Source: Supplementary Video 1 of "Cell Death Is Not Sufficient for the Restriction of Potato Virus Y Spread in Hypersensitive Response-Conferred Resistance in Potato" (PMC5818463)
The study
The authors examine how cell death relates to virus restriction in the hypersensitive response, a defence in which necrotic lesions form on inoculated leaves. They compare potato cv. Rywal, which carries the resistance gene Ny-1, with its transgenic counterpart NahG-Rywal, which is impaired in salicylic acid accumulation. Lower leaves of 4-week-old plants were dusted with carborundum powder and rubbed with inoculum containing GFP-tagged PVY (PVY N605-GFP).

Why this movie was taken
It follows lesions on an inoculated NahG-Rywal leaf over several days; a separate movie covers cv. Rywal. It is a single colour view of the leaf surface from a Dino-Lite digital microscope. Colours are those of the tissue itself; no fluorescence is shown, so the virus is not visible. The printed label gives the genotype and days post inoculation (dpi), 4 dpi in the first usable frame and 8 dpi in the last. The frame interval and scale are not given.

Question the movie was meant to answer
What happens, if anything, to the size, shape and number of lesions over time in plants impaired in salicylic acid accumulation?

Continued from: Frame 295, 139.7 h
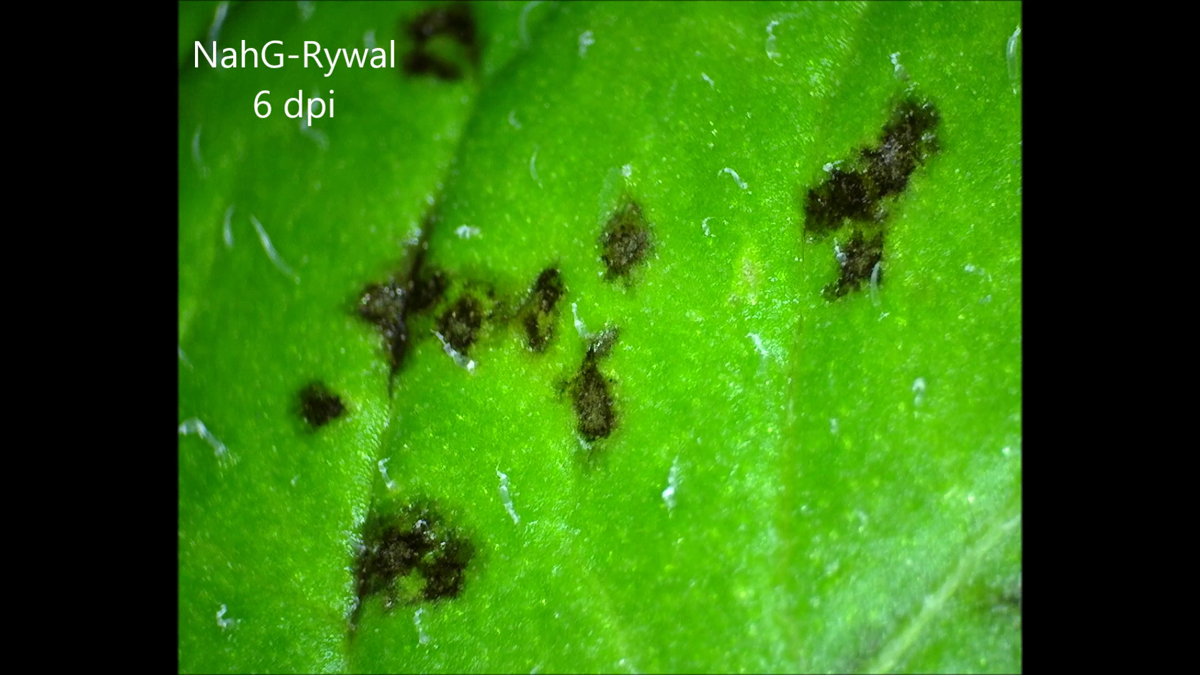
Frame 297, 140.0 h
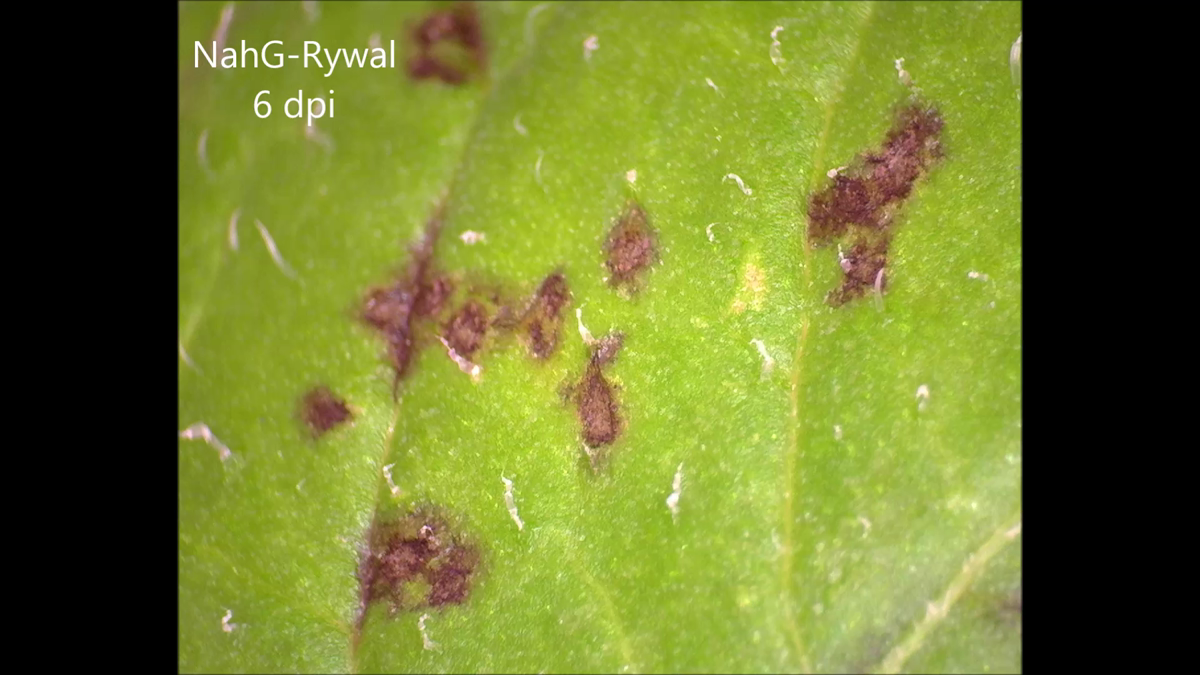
The leaf's death zones hold steady over these roughly 20 minutes. The bridges, side prongs and vein streaks formed in the preceding burst keep their extent, and no new focus appears. The whole leaf turns paler and its lesions redder at once, so this is another lighting or colour-balance change. It neither continues the burst nor reverses it, and the pale patch has only become easier to see again.

The lesions now look graded. Uniformly brown cores grade into dull, olive-brown tissue along the upper edge of the fused lower-left lesion and below the tapered one. These cells have probably collapsed recently, with their phenolics not yet fully oxidised; further browning there would support that. Yellowed tissue persists within and below the mid-lamina pair, so some cells there are losing chlorophyll without having browned.

Along the left vein, an unbrowned stretch still separates the upper streak from the lower lesion, so visible cell death is not yet continuous between them.

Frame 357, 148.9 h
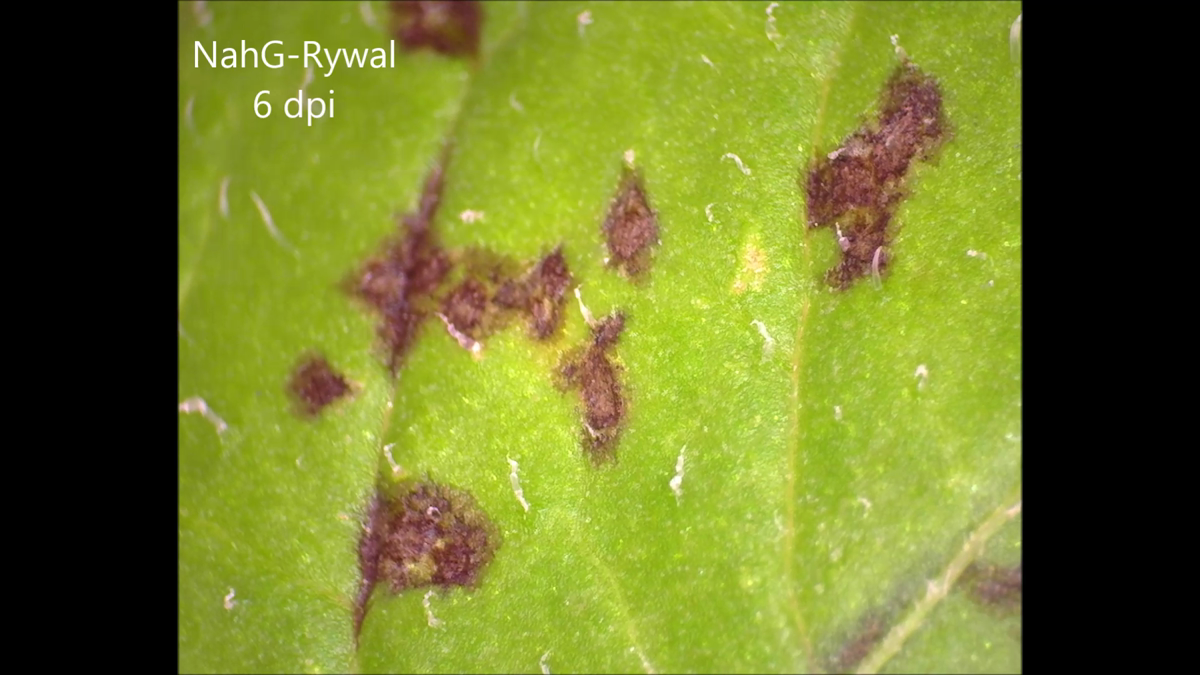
The burst of cell death runs down only gradually, from about 4% of lesion area per hour to between 1% and 2%. In the first four or five hours, the lower-left lesion browns across part of its green islands and olive upper edge, the tissue below the tapered lesion darkens, and the mid-lamina bridge consolidates; later changes are slighter. This supports recent collapse followed by phenolic oxidation, as predicted.

New tissue also dies. Beside the large oblique vein, the dusky near flank darkens by about 144 h into a brown band following the vein, and the browning on its far side thickens. Cells along this large vein are therefore dying too, which matters because its phloem would carry virus out of the leaf, though the movie cannot show entry. The central-vein group fuses into one lesion, the upper mid-lamina lesion now tapers to a hair base, and browning from the lower-left lesion extends farther down the left vein. The stretch between that lesion and the upper streak remains unbrowned.

Between the mid-lamina pair and tapered lesion, tissue yellows more strongly, so its cells are probably infected or stressed; browning there would join these foci. The pale patch is unchanged.

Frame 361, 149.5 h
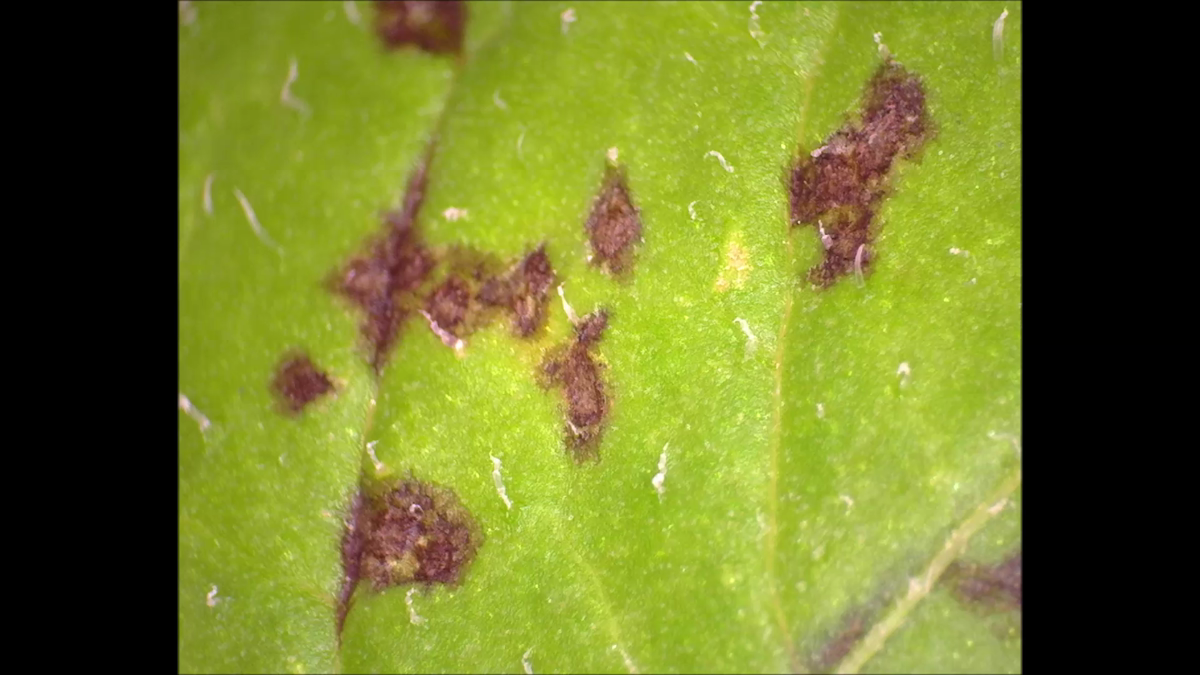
The leaf's death zones hold steady over this interval of just over half an hour, in keeping with a burst that has run down. The merged foci keep their margins, the vein streaks end at the same points, the band beside the large oblique vein is no longer than before, and no new focus appears. More of the browned tissue beyond that vein is visible only because the leaf has shifted.

The lower-left lesion still has an olive-brown fringe along its upper outer edge and a few yellowish islands. Cells there may have collapsed without fully oxidising their phenolics, or living and dead cells may be interspersed. The yellow tissue between the mid-lamina pair and the tapered lesion has not browned either, and the stretch of left vein between the upper streak and lower lesion remains unbrowned. Those places are where renewed death would show first if infected cells are still waiting to collapse.

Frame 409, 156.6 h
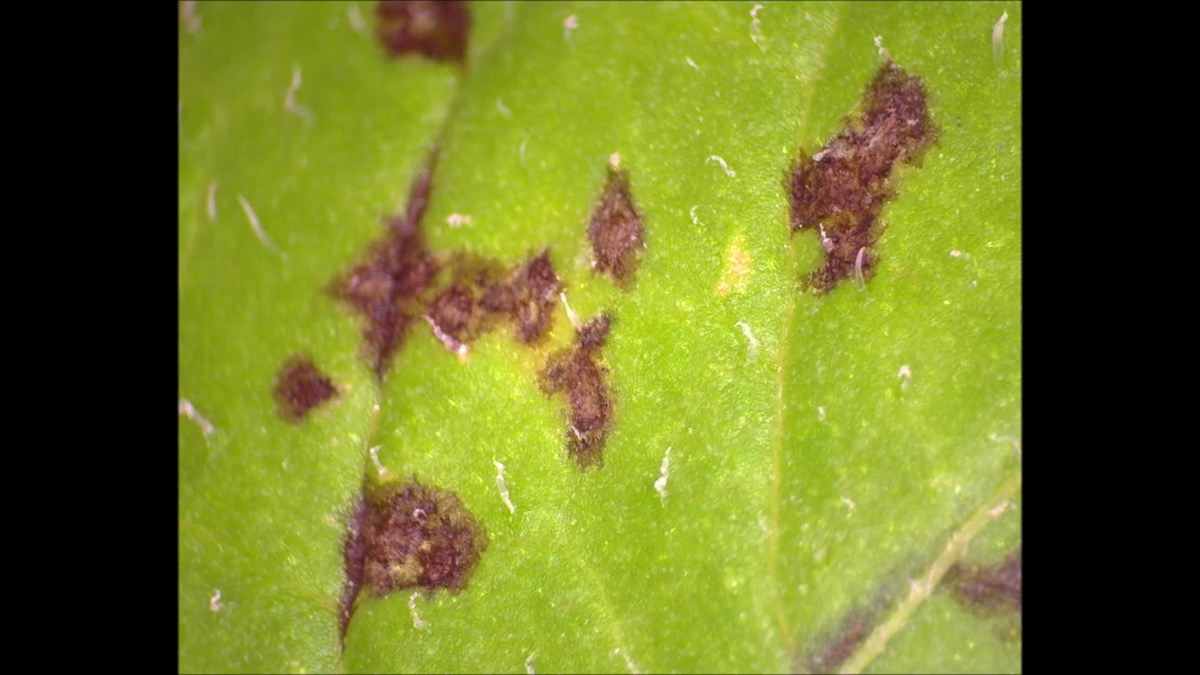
The leaf's lesions have returned to slow creep: over seven hours little new tissue dies, and the gains are confined to existing margins. Beside the central vein, the lowest lobe of the merged lesion edges toward the vein around a small notch of green tissue. The upper mid-lamina lesion lengthens slightly at its lower tip, away from the hair base. Such small, scattered advances fit cells collapsing a few at a time, whether newly invaded or infected earlier.

The places most likely to die next have mostly held. The yellow tissue between the mid-lamina pair and tapered lesion has not browned, and the left vein still has its unbrowned stretch. The olive tissue above the mid-lamina bridge has darkened little, so some of its cells may still be alive, or their phenolics are oxidising slowly.

The earlier burst began near 135.5 h, so a daily trigger would predict renewed rapid death from about 159 h. No new focus appears.

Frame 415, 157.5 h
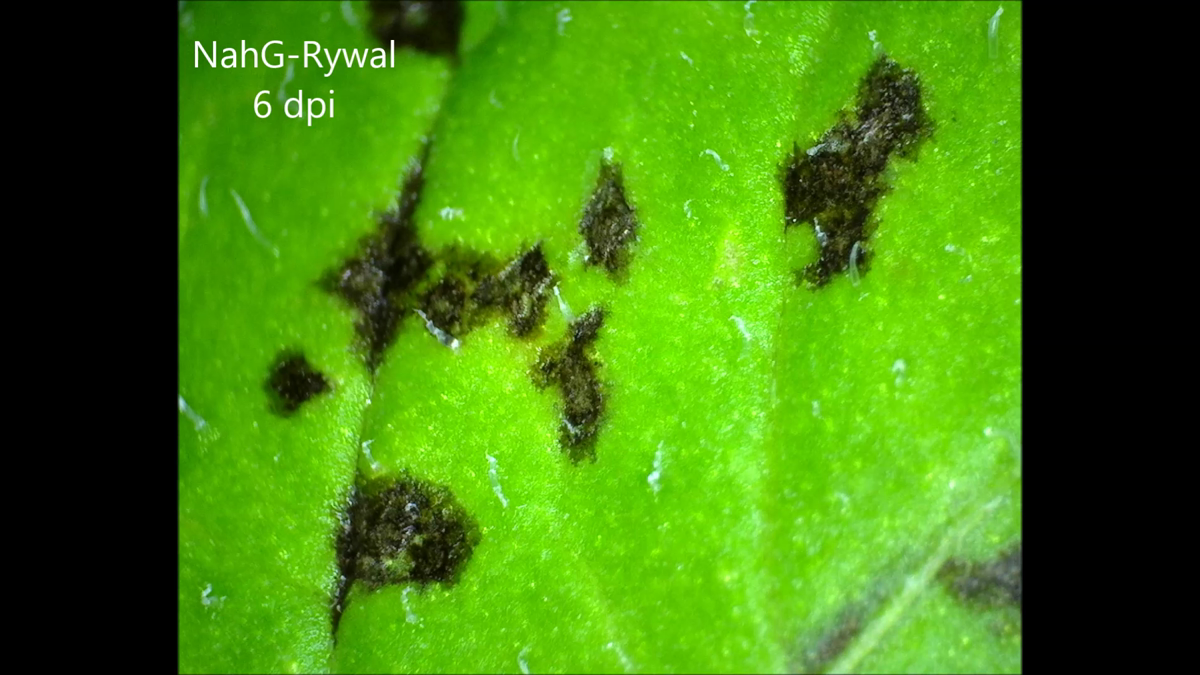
The leaf's lesions hold steady over this hour. From 156.9 h the lower-left lesion keeps its margin, the vein streaks end at the same points, the notch beside the central vein stays green, and no new focus appears. The sudden blacker lesions and greener lamina reflect changed illumination or colour balance, so the fading yellow tissue and pale patch are not regreening.

This switch may still have biological meaning. Similar ones came near 108 and 131 h, each reversed about eight and a half hours later. In earlier work these genotypes were grown with 16 h light and 8 h dark at 20 °C (PMC3935562), so the shorter phases are probably nights, when the microscope's own lamp lights the leaf. Death followed that schedule: growth quickened late in the first such phase and ran fastest soon after it ended, and the burst began about four hours into the second and faded over the hours after it. If the cycle times collapse of already infected cells, rapid death should resume around 161–163 h. Unchanged margins now neither support nor refute that.

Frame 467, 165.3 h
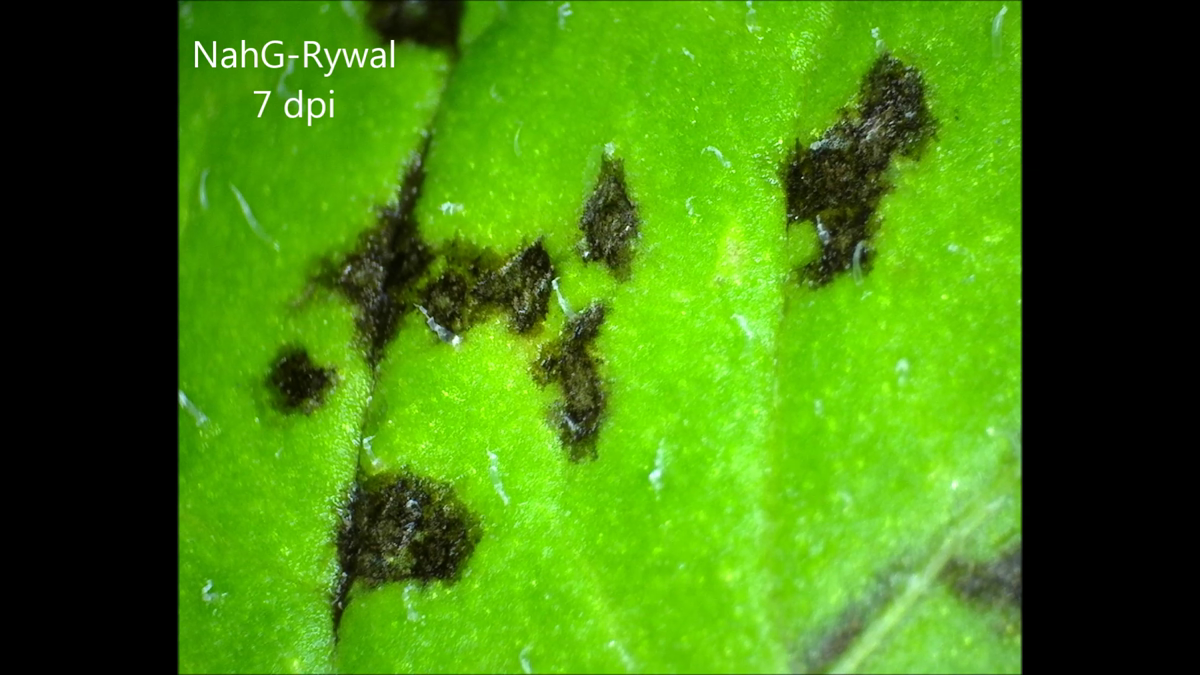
The leaf's cells are dying slowly again, mostly late in the interval and at established margins. There is no leaf-wide burst near 161 h, which weakens my idea that the lighting cycle times collapse; total growth stays near 1% of lesion area per hour. After about 163 h, the lesion straddling the left vein extends a thin, ragged brown prong into the lamina, toward the small round lesion nearby. That lesion's margin widens by nearly a fifth from about 161 h, the brown band beside the large oblique vein broadens, and the tapered lesion gains a faint fringe near its lower end. A late pulse remains possible, so the hours after the next lighting change matter.

The prong probably marks a narrow file of collapsing cells, perhaps along a minor vein, either newly invaded by PVY or infected earlier. Green tissue still separates the two lesions.

The yellow tissue above the tapered lesion and the notch beside the central vein still have not browned, so yellowing does not commit cells to prompt death. No isolated new focus appears.

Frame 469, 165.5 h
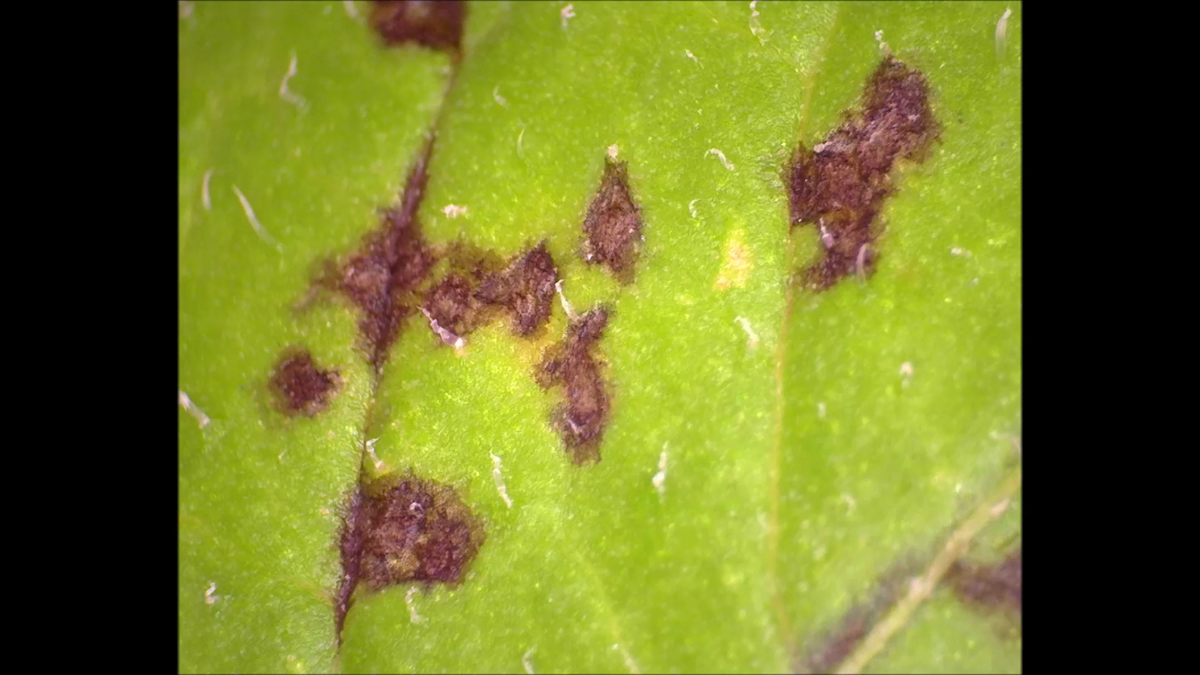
The leaf's lesions hold steady over these few minutes: no margin advances and no new focus appears. The simultaneous paling of the lamina and reddening of the lesions marks the third reversal of the lighting after about eight and a half hours. This strengthens the case for a repeated schedule, but not for its control of cell death.

The new view helps read tissue state. The prong beside the left vein is dull tan at its outer end, and the lower-left lesion keeps an olive-tan fringe and a yellowish island. Cells there have probably collapsed without full phenolic oxidation, or lie mixed with survivors. The yellow tissue above the tapered lesion remains chlorotic and unbrowned.

The stretch of left vein I called unbrowned carries a hair-thin dark line in both frames, reaching the lower lesion. It is darker than the central vein, so a narrow file of cells may have died there, though shadow in the vein groove remains possible.

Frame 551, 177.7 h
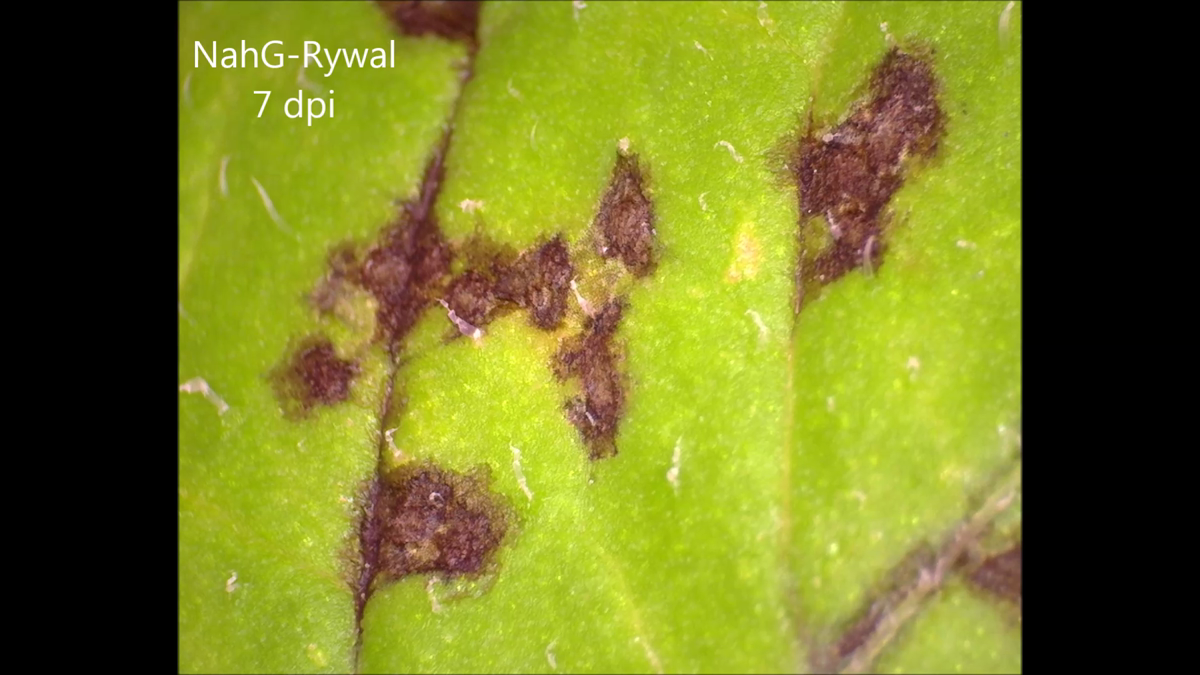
Cell death has picked up again across many foci, fastest before about 167.6 h at some 5% of lesion area per hour. From about 166 h, tissue between the left-vein lesion and the small round lesion yellows within little more than an hour, as does tissue between the upper mid-lamina lesion, the mid-lamina pair and the tapered lesion. Over the next ten hours, both areas turn dull tan and sunken-looking, nearly joining these foci. Their cells probably lost chlorophyll, then turgor, with little phenolic oxidation so far. Yellowing can therefore lead quickly to collapse, although the older yellow tissue beside the tapered lesion has still mostly not browned.

Death also spreads along veins. The band beside the large oblique vein nearly triples in area and comes to cover both flanks of that vein, while the central-vein lesion sends a brown streak down its vein and encloses the shrinking green notch. The lower-left lesion gains a tan fringe. Vein-associated cells seem to favour spread, but this does not show phloem entry.

The quickening from about 163 h into the first hours of the new lighting phase matches the timing of the 114–120 h and 135–144 h episodes, so a daily rhythm again looks plausible.

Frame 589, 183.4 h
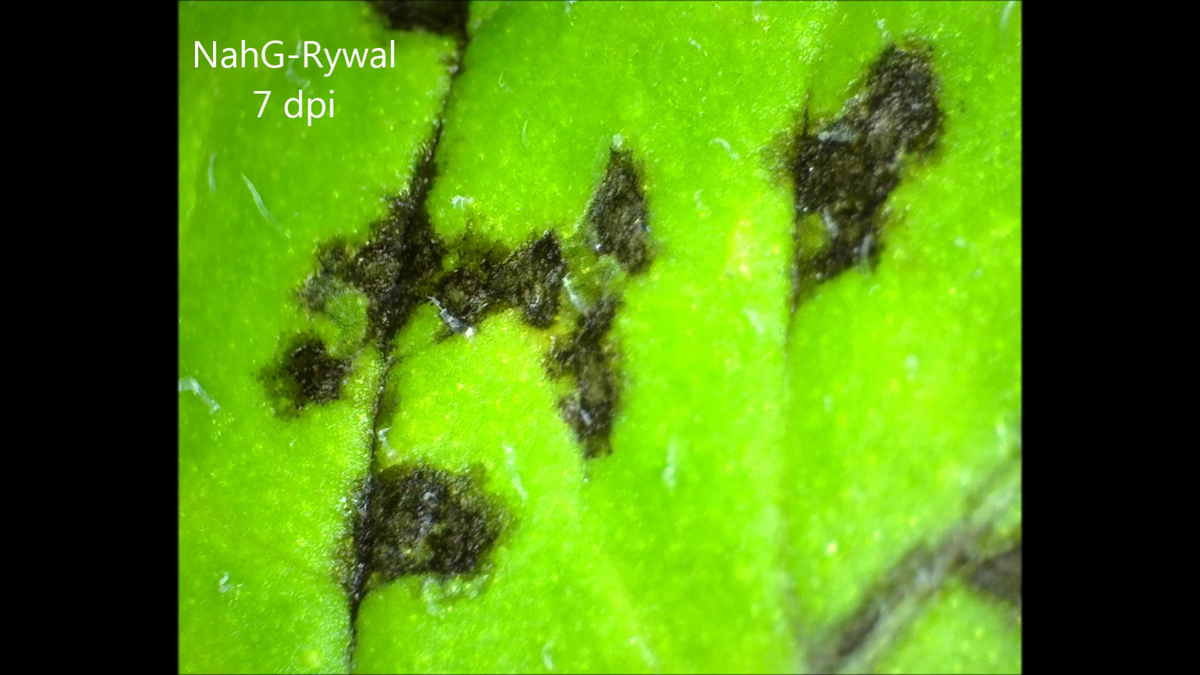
The leaf's death zones pause again after the latest pulse. For about five hours no margin clearly advances, the central-vein lesion still encloses its green notch, and no new focus appears. Newly collapsed tissue beside the left vein and between the mid-lamina foci stays tan without browning, so its phenolics are oxidising slowly, or it holds few of them.

The lighting then switches for a fourth time, blackening lesions and brightening lamina without new death. Under it the separate pale patch almost vanishes into the lamina, whereas the tan areas stay dull and grey-green. Their cells therefore differ from merely chlorotic ones, supporting collapse, with flattened or fluid-filled tissue probably scattering light differently.

The switches recur roughly daily, and growth quickened about four to six hours after each of the three before. If infected cells are being synchronised, a further pulse should begin near 187–189 h; continued stasis would weaken the idea.

